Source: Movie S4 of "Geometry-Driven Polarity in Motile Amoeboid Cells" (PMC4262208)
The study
The authors place cells of the social amoeba Dictyostelium discoideum in narrow microfluidic channels (PDMS sealed to a glass coverslip), film them, and ask how confinement between side walls affects cell movement and the cytoskeleton. Cells were starved in buffer for about three hours. No chemoattractant gradient was imposed; a gentle buffer flow ran through the channels.

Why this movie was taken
It is part of the live imaging of the cytoskeleton in confined cells. The cell has the AX2 background and co-expresses LimE-RFP, which marks filamentous actin, and myosin II-GFP. Only LimE-RFP is shown here (red, single panel); myosin II in the same cell is in a separate movie. Images are laser-scanning confocal sections in a plane passing through the centre of the cell body. The channel, apparently the 10 µm wide, 20 µm high type, runs horizontally; its walls are not labelled or visible. The printed clock runs from 0.0 to 9.1 min, about 2 s per frame. No scale bar.

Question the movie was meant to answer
Where is F-actin found in a cell inside a narrow channel, and how does its distribution change, if at all, over time?

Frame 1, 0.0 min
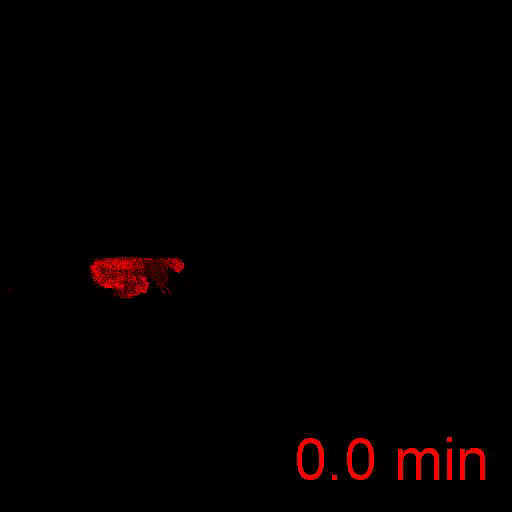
This is a single starved Dictyostelium cell, an amoeba that crawls by polymerising actin. Branched actin networks, nucleated by Arp2/3 and promoted by Ras, PI3K and Rac signalling, push the membrane out as pseudopods, while a thin cortex, contracted by myosin II, retracts the rear and restrains the sides. On open surfaces such cells without a gradient extend pseudopods in varied directions. Here side walls limit those directions, so the experiment asks whether F-actin settles at particular places, such as the ends or wall contacts, and whether it stays there. LimE-RFP binds filaments reversibly, so local enrichment reports F-actin, while an unbound pool contributes to the diffuse cytoplasmic signal.

At the start the cell is not a neat plug with one actin-rich front. One long side is straight, probably flattened against an unseen wall, while the opposite side is lobed and apparently free. LimE is strong through much of the broader end and its rounded lobe, with no sharply resolved cortex. A dimmer region separates this from a small bright patch at the other tip, possibly a second protrusion, and fine filopodium-like projections extend from the free side nearby. F-actin thus seems present at both ends, but one frame cannot reveal which leads.

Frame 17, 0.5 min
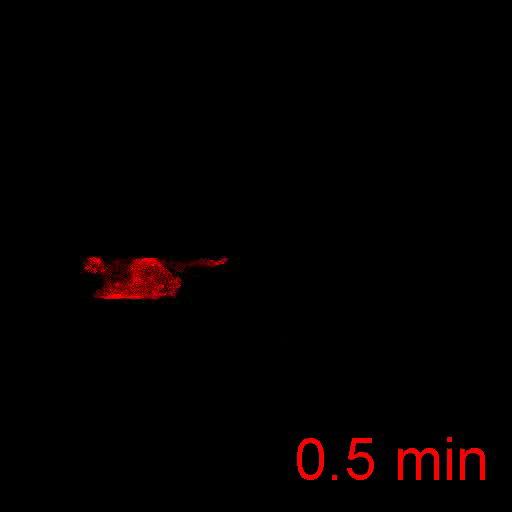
The cell has bridged the channel, and F-actin is now concentrated where it meets the second wall. The lobed side spread and flattened by about 0.2-0.3 min, then a thin LimE-rich band sharpened along the new straight edge and persisted. Contact preceding the clear band suggests that touching the wall promotes local actin assembly or stabilises cortical filaments, probably through adhesion, though a flattened cortex seen edge-on could exaggerate it.

Meanwhile the small tip patch advanced steadily along the first wall as a slender, actin-tipped process. If the cell's span is the 10 µm channel width, it gained roughly 10 µm in half a minute, plausible for a polymerisation-driven pseudopod, although flow might help draw it out. The opposite end moved slightly outward and kept its own LimE patch, while the region beside it dimmed. F-actin is therefore redistributing within seconds, and the cell is elongating both ways without a single settled front.

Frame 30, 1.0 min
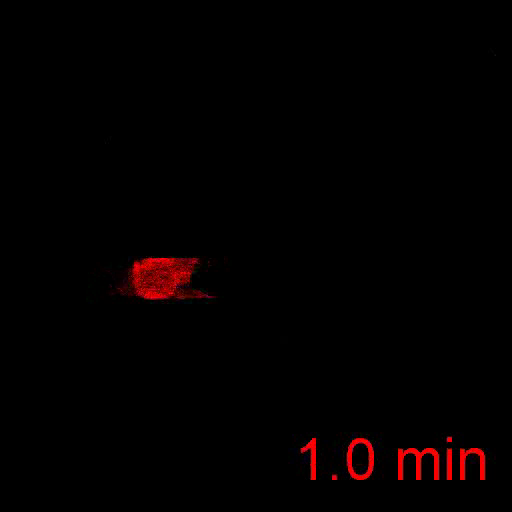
The cell is giving up its two-way stretch and beginning to polarise. The end opposite the slender process loses its LimE patch and withdraws, leaving only faint signal by 0.8 min, while F-actin fills a compact, channel-spanning body edged by brighter cortex at about 0.7-0.8 min. The dim end is still full of cytoplasm: in the companion recording of this cell, myosin II-GFP rises there to nearly twice the mid-body level at 0.8-0.9 min. The new rear is thus set up by exchanging F-actin for myosin II, whose contraction probably pulls it in.

The slender process was not the winning front: its stalk faded first, then its tip drew back slightly and dimmed, though it may partly have left the confocal plane. From about 0.6 min the cell instead pushed a new protrusion along the opposite wall, now a tapered process, and after 0.8 min the body also advanced along the first wall, leaving a concave front between them. The walls probably guide these pseudopods.

The wall-contact actin band faded beneath the withdrawing end and persisted under the body, so contact alone does not maintain it; local assembly or stabilisation probably continues only where the cell remains active.

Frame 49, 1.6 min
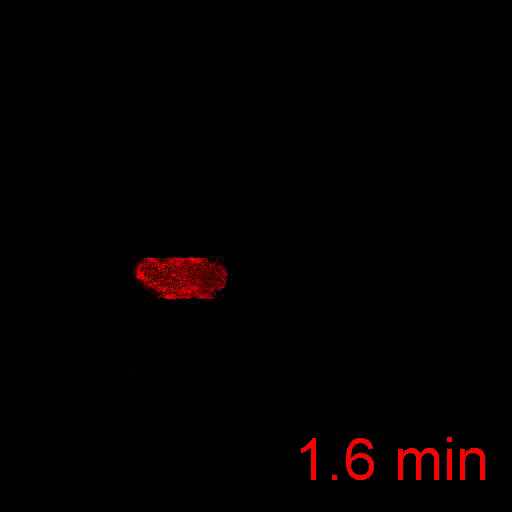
The cell now replaces its competing wall-guided pseudopods with one broad front spanning the channel. The tapered process along the second wall is gone by 1.1 min, leaving only a faint speck ahead that lasts to about 1.3 min, perhaps a membrane remnant or an out-of-plane tip. The first-wall side leads until about 1.2 min, the second-wall corner catches up by 1.4 min, and the front becomes blunt, then convex. If the span is 10 µm, the main front gains roughly 7-8 µm.

The faint tail disappears early, but the rear then barely moves, so the body lengthens. Its corner peels off the second wall, and that contact shifts forward, suggesting local de-adhesion and probably myosin II-driven contraction. LimE marks the rear cortex and both wall contacts, with patchy bands. The advancing front has a thin rim but is not the brightest region, so protrusion here does not require a large F-actin accumulation; pressure may contribute.

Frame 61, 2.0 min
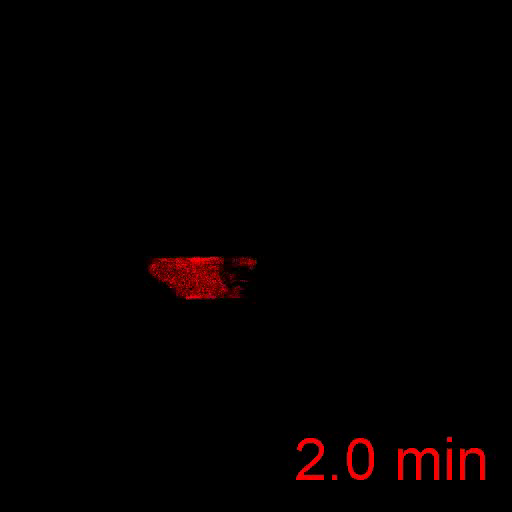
The cell keeps advancing, but its broad front breaks up into separate protrusions again, so it has a stable direction without a stable front. The rim turns ragged by 1.7 min and pulls ahead of a dim zone. By 1.8-1.9 min F-actin is concentrated in a leading process along the first wall and a shorter one along the second, with finer projections between them. The dim zone is cytoplasm poor in F-actin rather than a gap: myosin II-GFP, recorded in the same cell, fills it to about body level while LimE is only some 40%. The actin rim has probably moved ahead of a region where filaments are disassembling, although bleb-like expansion could look similar.

The rear now follows. If the span is 10 µm, it gains about 3 µm while the leading tip gains about 7 µm, and the second-wall edge peels further into a slanted flank as the rear LimE patch weakens. Along that wall, the rearmost F-actin patch fades, while the next stays nearly fixed as the cell passes over it. That suggests anchored, adhesion-like foci that disassemble near the rear, rather than a band carried along with the cortex.

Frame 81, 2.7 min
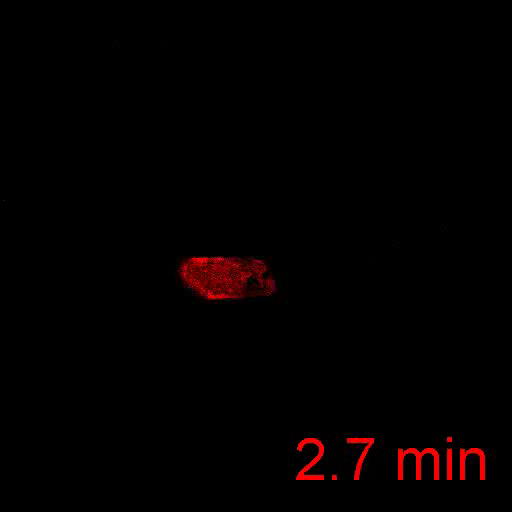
The cell switches its leading edge from one wall to the other while its rear catches up. The first-wall process reaches furthest at about 2.1-2.2 min, then vanishes by 2.3 min, through retraction or by leaving the section. A lobe along the second wall takes over and gains roughly 7 µm by 2.7 min, if the span is 10 µm. Travel direction therefore outlives any one pseudopod, so polarity probably resides partly in the cell body and rear.

The rear advances steadily, also about 7 µm, and the cell shortens slightly. Its pointed end becomes blunt, with LimE outlining the rear cortex and both wall contacts around a dimmer interior, consistent with a contractile rear.

On the second wall, the older F-actin patch fades around 2.3-2.4 min and a new one brightens ahead, then stays nearly fixed as the cell passes over it. This strengthens the anchored-focus reading. The dark hollow behind the front may be medium trapped between lobes or a vacuole.

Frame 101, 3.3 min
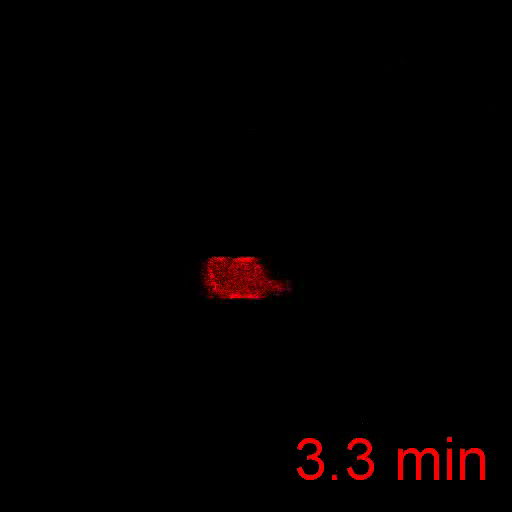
The cell keeps moving the same way, but its rear now outpaces its front, so it shortens into a compact plug. If the span is 10 µm, the rear steadily gains about 6 µm. The leading lobe reaches ahead until about 2.9 min, joined by a strip that is dim for LimE but filled with myosin II-GFP in the companion recording, so the lobe is connected by F-actin-poor cytoplasm. It then fades. The body fills in behind it to a blunter front by 3.1 min, and a new tapered process near the second wall follows by 3.3 min. The earlier hollow excludes both markers and opens forward between the two lobes before closing by 2.8 min, so it was a cleft of medium rather than a vacuole.

On the second wall, the F-actin band resolves into separate foci at 3.0-3.1 min, with the membrane probably lifted between them. The rearmost stays nearly fixed as the cell's trailing edge closes over it, squaring the rear, then fades by 3.2-3.3 min. The next persists and its band extends forward. This fits sequential adhesions that assemble ahead and release behind, while rear contraction, probably by myosin II, pulls the body forward.

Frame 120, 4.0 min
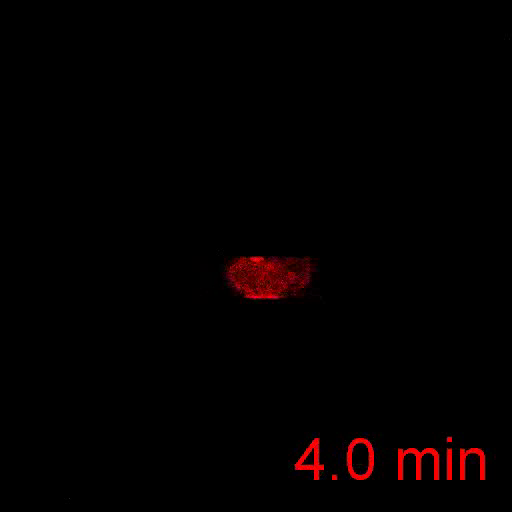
The cell keeps its direction but moves its main advance back toward the first wall, again replacing a narrow pseudopod with a broad front. The process along the second wall thins to a LimE-bright tip that settles near the wall and almost stalls by 3.7-3.8 min, then fades in place. It probably lost actin assembly or left the section. Meanwhile the body front gains roughly 11 µm, if the span is 10 µm. It is blunt at 3.7 min, then leads along the first wall, and ends as a ragged lobe dimmer than the mid-body.

The rear gains only about 5-6 µm, so the main body lengthens. On the second wall, the rear focus weakens and its membrane lifts off at 3.8-3.9 min, turning the squared rear into a rounded flank. By 4.0 min the front corner has also lost its bright contact, leaving one short F-actin band beneath the middle. A first-wall patch stays roughly fixed as the cell passes. This supports anchored contacts at both walls; release at the rear probably involves contraction.

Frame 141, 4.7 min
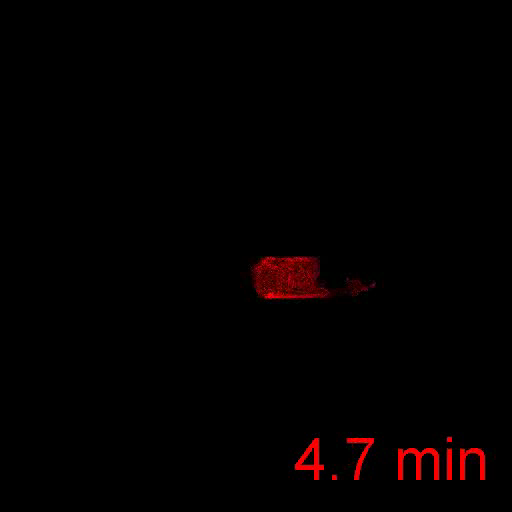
The cell switches its lead back to the second wall, again by breaking up a broad front. The dim, ragged lobe pulls ahead of the dense body by 4.1 min, then a gap opens within it on the first-wall side at 4.2 min. Its first-wall remnants disappear by 4.5 min, while the second-wall part becomes a slender process with a dim stalk, a LimE-richer tip and fine projections. If the span is 10 µm, the tip gains roughly 14-15 µm at a fairly steady pace and the rear about 6 µm, so this pseudopod outruns the body. The stalk is not simply missing from the section: myosin II-GFP in the same cell fills it to about 70% of body level, while LimE is only 20-30%. F-actin has therefore largely disassembled behind the advancing tip, leaving a cytoplasm-filled stalk.

F-actin at the second wall turns over as the lead changes. The old band weakens at 4.2 min, and another brightens farther forward, then lengthens beneath the body behind the process. From 4.4 min its back end stays nearly fixed as the rear closes over it. The first-wall patch also reappears farther forward, but later fades. This again suggests anchored contacts renewed from the front, most strongly on the wall the cell now follows.

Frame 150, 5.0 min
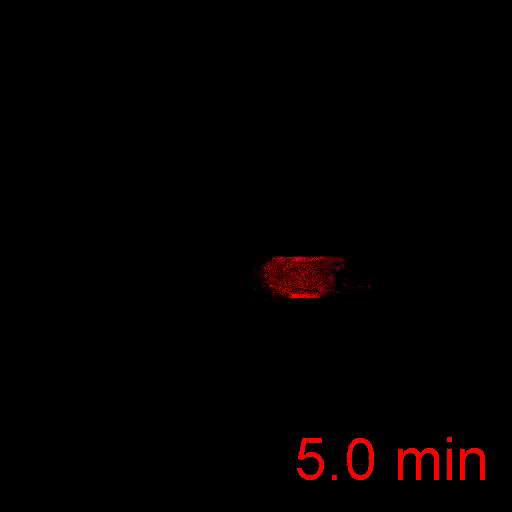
The cell moves its lead back to the first wall, abandoning the slender second-wall process. That process thins and reaches slightly farther by 4.8 min, then fades to faint specks by 4.9 min. Myosin II-GFP leaves it too in the companion recording, so the process has probably withdrawn or left the section rather than only losing its filaments. Meanwhile the body advances along the first wall, gaining about 6 µm if the span is 10 µm, and slants into a leading corner with a ragged edge. The rear gains only about 2-3 µm, so the main body lengthens.

On the second wall, the long F-actin band is remodelled into a short, intense patch under mid-body. Its rear part breaks into a small focus that fades by 4.9 min as the flank lifts and rounds, and its forward part weakens with the process. Between them, one stretch brightens by about a third and stays nearly fixed. Actin is therefore probably added or stabilised at this contact while its neighbours release, which supports an anchored, locally controlled site. LimE also strengthens along the first wall, consistent with renewed contact there.

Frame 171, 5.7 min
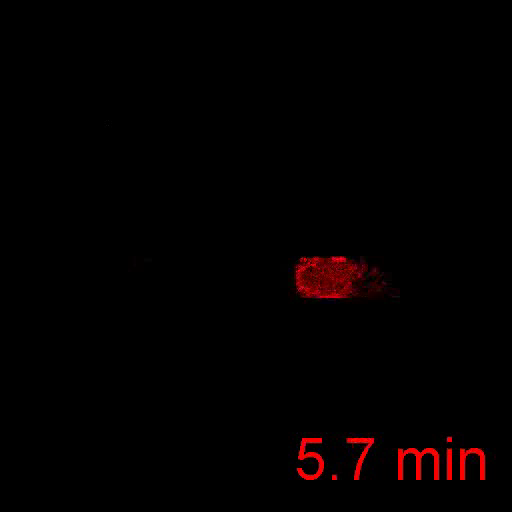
The cell repeats its cycle: it fills in a front across the channel, separates that front's actin rim from the dense body, then shifts the lead to the second wall. The first-wall corner leads until about 5.2 min while a second-wall lobe catches up. By 5.4-5.5 min, a ragged LimE rim lies ahead of a dim zone, and by 5.7 min the front tapers forward along the second wall. The leading tip gains about 13 µm and the rear 7-8 µm, if the span is 10 µm. The dim zone is mostly actin-poor cytoplasm, perhaps with small clefts: LimE is about a quarter of body level there, whereas myosin II-GFP in the same cell is at three-quarters or more.

The second-wall F-actin patch dims near 5.2 min, recovers by 5.3 min, and stays almost fixed as the rear closes over it. After 5.5 min it fades, and another patch, faint at 5.5 min, brightens just ahead. This favours replacement of anchored contacts over sliding, with their actin possibly fluctuating meanwhile. The rear squares up with LimE along its cortex around a dimmer interior, consistent with contraction pulling the body forward.

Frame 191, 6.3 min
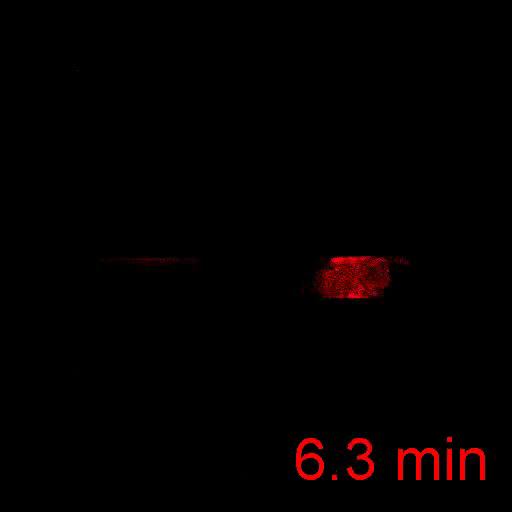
The cell moves its lead back to the first wall and releases its rear contacts before the rear moves. The second-wall process fades by 5.9 min, while a first-wall process extends over a concave front. Its tip nearly stalls after 6.1 min, then the body front bulges forward below it. If the span is 10 µm, the body front gains about 9 µm and the rear 4-5 µm, mostly after 6.1 min.

The second-wall F-actin band lengthens until 5.9 min, then shortens from behind while its forward end stays nearly fixed, ending as a short patch under mid-body. The rear peels from the first wall from about 5.9 min, then from the second around 6.1 min. This order suggests that contacts limited retraction, with contraction probably pulling the rear once they weakened. A first-wall patch is bright again by 6.3 min.

Far behind, a faint LimE-positive strip lengthens along the first wall, mainly toward this cell. It is probably another cell's thin process or flattened edge, partly in the section; a passive trail would not be expected to grow.

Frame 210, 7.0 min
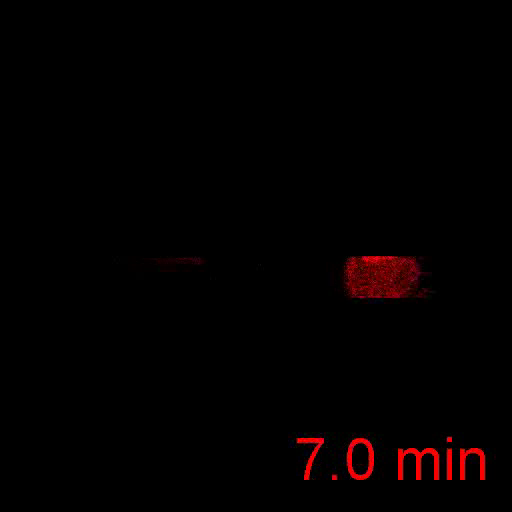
The cell runs its cycle again, this time with front and rear moving in step. If the span is 10 µm, the body's front and rear each gain about 7 µm, roughly 10 µm/min, so net speed stays steady while the front is rebuilt. The first-wall process is gone by 6.4 min, replaced by a broad front. A lobe pulls ahead of a dim zone by 6.7 min, and a ragged process then leads along the second wall. It nearly stalls after 6.8 min while the dense body fills in behind it.

A second-wall F-actin patch stays almost fixed from 6.7 to 6.9 min as the rear approaches and squares up, then gives way to a thin, longer band, again favouring anchored, transient contacts. The first-wall patch weakens and returns farther forward by 7.0 min, when cytoplasmic LimE looks rather even. The rear's steady advance probably reflects continued contraction with little resistance from its loosened contacts.

The distant strip fades at its far end while its near end edges forward, supporting another cell.

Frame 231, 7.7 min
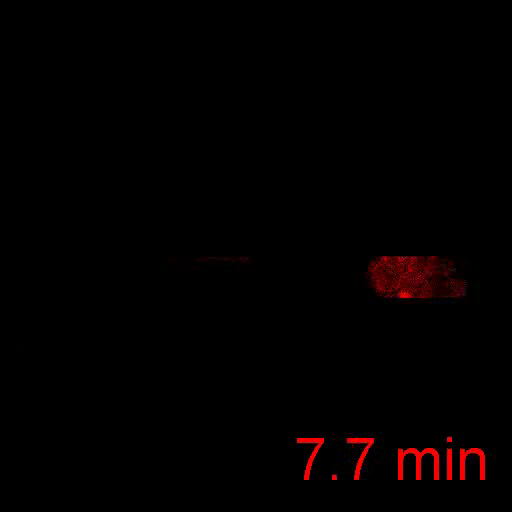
The cell again swaps its leading wall, but now the new front grows from the body rather than from the old pseudopod. The second-wall process is lost by 7.2 min as a lobe advances along the first wall, leaving a slanted front. From 7.3 min the second-wall side fills in rapidly. The first-wall tip tapers, slows and disappears by 7.7 min, leaving a blunt, dim second-wall lobe in front. If the span is 10 µm, the leading tip gains about 9 µm and the rear about 6 µm.

The rear corner peels from the second wall mainly before 7.3 min. A faint, nearly stationary speck remains behind until about 7.4 min, perhaps a stretched membrane attachment. On that wall, one F-actin patch holds its place from 7.2 to 7.4 min and then fades, while a second brightens about 5 µm farther forward and becomes an intense, nearly fixed focus by 7.5 min. The first-wall patch weakens. This is replacement of one anchored contact by another, with no sliding between them.

The distant strip's near end advances steadily by about 11 µm, gaining on this cell and strengthening the case for a second migrating cell.

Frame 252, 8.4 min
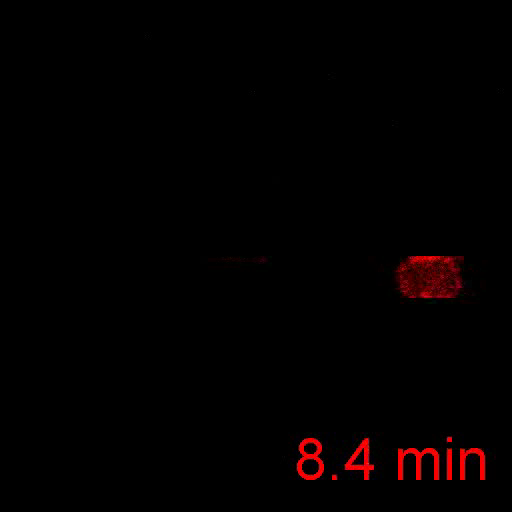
The cell abandons another lobe and advances as a compact plug, its front rebuilt from the dense body. The second-wall lobe, now nearer mid-channel, runs ahead across a very dim zone, gaining about 5-6 µm by 8.0 min if the span is 10 µm. Its F-actin breaks into faint fragments and is nearly gone by 8.3 min. The lobe itself stays whole: myosin II-GFP in the same cell shows a continuous process that brightens and shortens back into the body between 8.1 and 8.25 min. The pseudopod thus loses its F-actin, gains myosin and retracts, probably by contraction. The rear gains about 7 µm over the interval, and from 7.8 min the dense body moves at nearly constant length, so losing the lobe does not stall migration.

The second-wall focus stays nearly fixed while an F-actin band lengthens ahead of it. As the rear closes over the focus around 8.1-8.3 min it weakens to a corner remnant, then the band dims too. The first-wall patch meanwhile brightens and extends forward, so contact-associated actin is shifting between walls, probably through local turnover.

The distant strip barely moves until 8.1 min, then edges forward, net about 4 µm, so it no longer gains on this cell.

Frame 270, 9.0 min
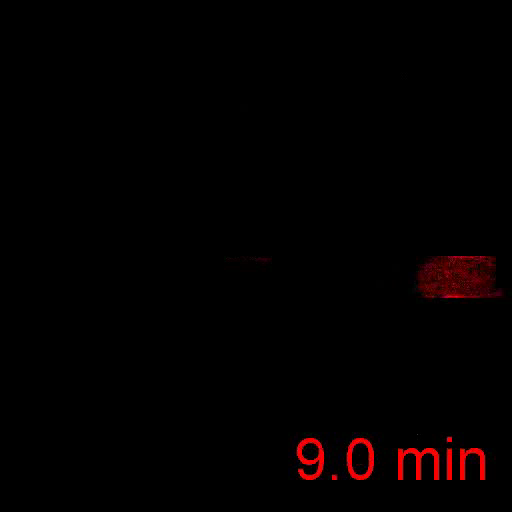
The cell rebuilds a broad front, then starts another wall-guided pseudopod, so the cycle continues to nearly the end of the movie. The front squares up at 8.5 min, leads slightly along the first wall at 8.6-8.7 min, then extends a small, dim process along the second wall from 8.8 min. If the span is 10 µm, its tip ends about 9-10 µm ahead of the old front. The rear advances steadily by about 5 µm, so the cell lengthens.

F-actin turns over at both walls, first out of step and then together. The broad first-wall patch fades by 8.8 min while a second-wall patch near the rear is still bright. That patch then fades in turn, and by 9.0 min new F-actin appears about 6 µm farther forward on the second wall and, less compactly, at a similar place on the first. Overall dimming cannot explain this rise, so contacts are being replaced by local assembly. Persistent travel thus coexists with transient fronts and changing wall-associated F-actin.

The distant strip shortens at both ends, then its near end recovers with little net gain, consistent with another cell's fluctuating edge.

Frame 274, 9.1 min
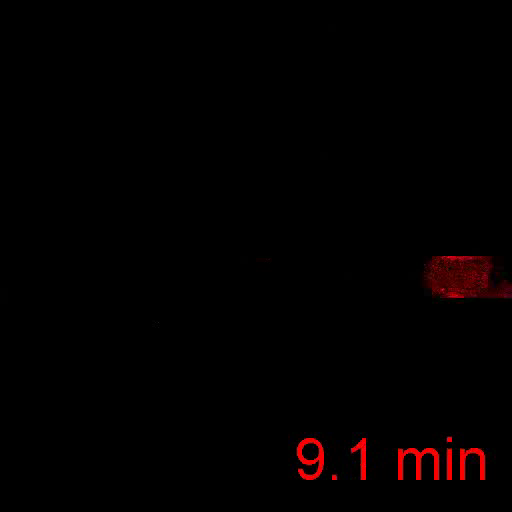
The cell ends the movie still in mid-cycle, extending its second-wall pseudopod while the dense body shortens behind it. The process thickens and leaves the field, so its tip gains at least 2 µm in about 8 s, if the span is 10 µm. The rear gains about 2 µm while the body front beside the first wall draws back slightly, so cytoplasm is probably being fed into the process, perhaps helped by rear contraction.

Contact-associated F-actin shifts again: the second-wall band shrinks from its front to a short, nearly fixed patch, as LimE strengthens along the first wall. The distant strip fades from its far end while its near end stays put.

Across the movie, F-actin is concentrated most persistently at wall contacts, in patches that form, hold and fade, and more briefly in the rear cortex and protrusion tips. Myosin II-GFP in the same cell forms no matching wall bands, so these patches are not simply thicker cytoplasm. Travel direction has been stable since polarisation, although no single front or patch was. Myosin II marks the initial withdrawal, but its role in the steady advance remains inferred.

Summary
A Dictyostelium cell crawls by polymerising F-actin at its front and wall contacts while its rear releases and retracts. At 0.0 min F-actin was present at both ends. By about 0.2 min the cell had bridged the channel, and by 0.5 min a LimE-rich band marked the new wall contact. Between 0.6 and 1.0 min one end lost its LimE patch and withdrew. In the companion recording of this cell, myosin II-GFP rose there to nearly twice the mid-body level, so contraction probably set up the rear. Travel direction never reversed afterwards. From 2.0 to 9.1 min the rear advanced about 68 µm, a steady 9-10 µm/min, if the cell's span is 10 µm.

The front was rebuilt repeatedly. Broad fronts broke up, and wall-guided processes led along one wall, then the other (first wall at 2.0 min, second at 4.7, first at 5.0, second at 7.0 and 9.1). Meanwhile wall-associated F-actin patches formed, stayed nearly fixed as the cell passed, and faded near the rear. Spots on the walls stayed bright for a median of about 20-25 s, far less than the nearly 2 min the cell took to pass. This fits anchored, transient contacts, although no adhesion protein was imaged.

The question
F-actin is enriched most persistently where the cell body meets the side walls, and more briefly at protrusion tips, the front rim and the rear cortex. This distribution changes continually: both ends are labelled at 0.0 min, a front and rear are distinct by 1.0-2.0 min, a long second-wall band lies beneath the body at 4.7 min, a first-wall patch is strong at 7.0 min, and a short second-wall patch remains at 9.1 min. The front is dimmer than the wall contacts, often below half the body level.

The movie answers location and turnover clearly for this cell, but the general question only partly. It is one cell and one section, and LimE dims by about a third. Myosin II-GFP shows no matching wall bands, so the patches are not merely thicker cytoplasm. The movie cannot show that confinement or wall contact causes the pattern. Stationary, repeatedly forming F-actin foci, lasting about 14 s, have also been seen along the walls of narrower channels in a chemoattractant gradient [PMC7849737].

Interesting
1. The lead passes between walls at irregular intervals, from about 0.1 to 1.7 min. Pseudopods at opposite walls may compete, or an excitable actin network may alternate; on open surfaces these cells also tend to zig-zag between left and right [PMC3310873]. The wall patches do not simply alternate in the same way, since total F-actin at the two walls is nearly uncorrelated. Alternation of the lead is fairly certain; regular timing is not. Test: kymographs of both walls in many cells, with PI3K/Ras reporters and different channel widths.

2. Wall F-actin patches stay nearly fixed, and rear advance sometimes follows their release (about 6.1 min). They may be adhesions that limit retraction. Stationary actin dots with lifetimes near 20 s are known beneath crawling cells [PMC9197732]. Confidence in anchoring is moderate, in mechanical load low. Test: co-image talin A and paxillin B, use non-adhesive walls, and measure wall traction. Actin dots persist in cells lacking both talins [PMC9197732], so losing talin alone may not remove them.

3. Leading lobes often lie beyond a zone dim for LimE, and fade without stalling the body (4.1-4.2, 7.8-8.3 min). These zones are mostly cytoplasm poor in F-actin, because myosin II-GFP fills them to roughly 70-100% of body level. The lobe lost at 8.0-8.3 min also brightened with myosin as it shortened, as the withdrawing end had at 0.8 min. F-actin loss followed by myosin-driven retraction may therefore clear losing pseudopods. Confidence is good for actin-poor cytoplasm, moderate for the mechanism.

4. Myosin II is only slightly enriched at the rear during steady walking, and another movie of this study shows a myosin II-null cell walking persistently with F-actin dense at its rear. Myosin II is therefore not essential for persistence, though it may help set polarity or speed. Test: switch myosin II activity on or off in walking cells.

